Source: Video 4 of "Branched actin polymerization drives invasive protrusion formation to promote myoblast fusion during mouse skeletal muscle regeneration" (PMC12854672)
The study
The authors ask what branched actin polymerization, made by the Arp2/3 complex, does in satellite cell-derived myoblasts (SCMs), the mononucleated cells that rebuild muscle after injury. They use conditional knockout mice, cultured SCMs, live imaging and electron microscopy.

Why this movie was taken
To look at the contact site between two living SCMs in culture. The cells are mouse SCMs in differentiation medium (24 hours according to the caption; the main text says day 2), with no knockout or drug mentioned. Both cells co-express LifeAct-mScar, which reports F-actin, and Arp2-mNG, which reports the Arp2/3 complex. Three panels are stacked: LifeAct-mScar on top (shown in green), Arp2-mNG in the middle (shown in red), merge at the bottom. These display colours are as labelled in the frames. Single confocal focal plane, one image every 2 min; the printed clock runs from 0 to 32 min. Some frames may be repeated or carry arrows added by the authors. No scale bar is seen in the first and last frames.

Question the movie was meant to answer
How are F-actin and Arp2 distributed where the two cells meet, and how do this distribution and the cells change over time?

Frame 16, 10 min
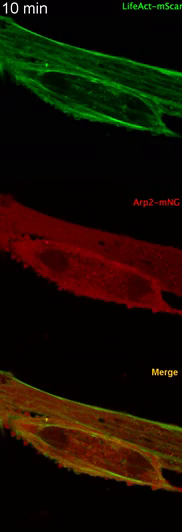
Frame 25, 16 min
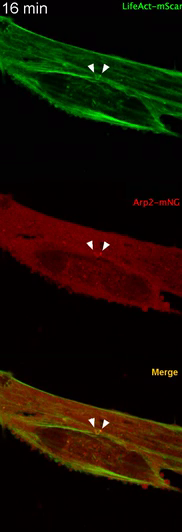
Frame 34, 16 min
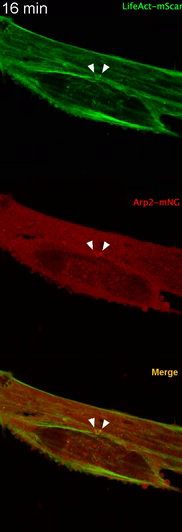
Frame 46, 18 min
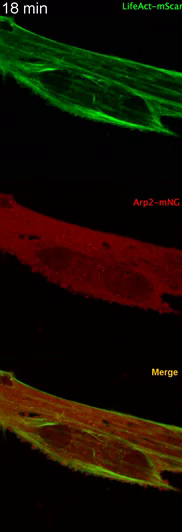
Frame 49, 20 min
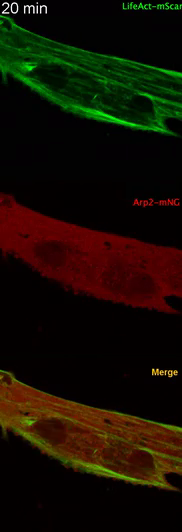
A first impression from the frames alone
A short-lived V-shaped pair of prongs with both markers coincides with the start of cytoplasmic mixing. Seen: a focus with both markers at 14 min, two diverging prongs at 16 min, none at 18 min. The Arp2-mNG rise in the upper cell is centred there at 16 min. Established: in fly muscle, Arp2/3-driven invasive protrusions precede pore formation. Inference: the Arp2-richer, apparently binucleate lower cell may have pushed paired projections into its partner, and the network was lost within one or two frames after opening. The paired form is unusual. It could be two separate protrusions, or the two rims of a pore cut in section, which would look like a V in a single plane. The second reading would make the prongs a consequence of the pore, not its cause.

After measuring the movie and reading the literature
Actin prongs still present as muscle cells merge
In one filmed fusion of two mouse muscle precursor cells, a pair of actin-rich prongs that the authors describe as preceding fusion appears in a single image in which protein is already passing between the cells, so this movie cannot show whether the prongs came before the opening.

What could not be tested comes first. This movie has no membrane marker, one plane, 2-min steps and one event, so the order of prongs and opening, the cell that owns the prongs, and their causal role cannot be decided here. Whether they also occur at contacts that do not fuse is unknown.

When muscle precursors fuse, one cell is thought to push actin-filled fingers into its partner before the membranes open. At 16 min a small V, nearly a closed loop, carries both F-actin and Arp2, its tips 3-4 pixels beyond the earlier boundary between the cells. It is seen at 1 of 17 time points; frames 25-45 are one frozen image and 46-48 are already 18 min. No similar shape appears elsewhere. The 14-min focus lies nearby, but equally strong foci are common, so it is not a demonstrated precursor.

Exchange of Arp2 is under way in that same image. The upper cell goes 81, 91, 93 and the lower 83, 73, 66 at 14, 16 and 18 min, with LifeAct flat. The step far exceeds all seven earlier intervals (+11.5 against at most +2.2). The rise centres mid-contact, at x=94.5 (78-109), with prongs at about 98. A second strip agrees on the centre but is broad, so the pore is not pinned to the prongs. Local thinning of the Arp2 edge beside them is partly a shift of the edge. A small upper-cell rise at 12-14 min leaves slightly earlier mixing possible.

The paper already reports these prongs: Fig. 4A' points to both, the legend names both markers and eight similar events, and the caption says they dissolved immediately after fusion. The text places them before membrane fusion. In this event, 1 of 1 prong images already shows exchange and none shows prongs alone.

My best reading is a protrusion that formed first and briefly outlived the opening (0.65, inference). The paper's TEM shows such protrusions need Arpc2 but not MymX. Against it, the structure is about 2 um long, beyond every control TEM finger (longest about 0.7 um), though similar to wide fly protrusions. A pore rim (0.2) fits the loop, but the loop is closed on the donor side.

Fly papers say the focus resolves before mixing; a mouse study saw cytoplasm pass as a protrusion's membrane vanished, so the overlap is not surprising. What is left is a modest timing point in one event, and Sens 2010 and Lu 2024, unread, may already settle it.

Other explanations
1. Rims of an open pore, or an actin loop around it (about 0.2). For: mixing already under way; near-closed loop with a dark centre in the frame and Fig. 4A'; size unlike TEM fingers. Against: the loop is closed on the lower-cell side, whereas pore rims in section should leave the passage between the cells open; no membrane marker.
2. Actin/Arp2 patch near a pore elsewhere along the contact or out of plane (about 0.12). For: two-marker foci are common at all times; single plane; broad source fit. Against: both fits centre within about 5 px of the prongs; no similar shape elsewhere.
3. Focus shift, bleaching or display scaling explains the Arp2 change (<0.05). Opposite changes in the two cells with flat LifeAct exclude common gain or bleaching. Total Arp2 falls later (906k -> 836k -> 737k), mostly after the event, so late levels are not used.
4. Mixing began slowly before 16 min, hence before the prongs. For: +3 to +6 upper-cell rise at 12-14 min. Against: lower cell not falling, no centre at the prong site, and within the size of other pre-fusion changes except at the right end. Not excluded; if true it would favour rival 1.
5. Arrowhead or compression artefact: rejected; seen in separate panels and in the authors' arrow-free Fig. 4A and enlarged 4A'.

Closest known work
Nearest: PMC12854672 (source, opened): the same prongs in the same event, placed before fusion. What is left as new is only the timing: exchange visible in the one prong image.
PMC8693863 (mouse, opened at passages): a protrusion at a single site in 85% of 46 fusions, cytoplasmic marker diffusing as the protrusion's membrane marker disappears, expanding pores seen. Closest for timing, and it makes overlap of a protrusion with mixing in mouse cells unsurprising; no Arp2 or paired prongs in the passages read.
PMC4546610 (fly, opened at passages): F-actin enrichments 'resolve prior to cytoplasmic mixing'; differs.
PMC4256407 (fly, opened at passages): foci disappear just before fusion; also wide TEM protrusions of about 2 x 2.5 um, similar in size to these prongs.
PMC13703696 (review, opened at passages): branched-actin protrusions help form and enlarge pores.
Unchecked: Sens 2010 (PMC2995175, not in the collection), source preprint PMC11482830, Lu 2024 (not found).

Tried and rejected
Focus, gain, bleaching: LifeAct flat, Arp2 opposite in the two cells. Drift <=0.1 px. Frozen frames identified. Marker overlap as a detector: rejected, equally strong foci occur at most times. 14-min focus as precursor: not established. Local loss of the Arp2 band as proof of the pore site: weakened by the band's upward shift. Source fit as proof that the pore is at the prongs: weakened, broad on a second strip; a similarly wide fit of opposite sign appears at 16-18 min as the gradient flattens. Pre-16-min mixing: small, not excluded. Strip values beyond x about 135 in a check fell on label text and were discarded. Video 3: no usable marker.

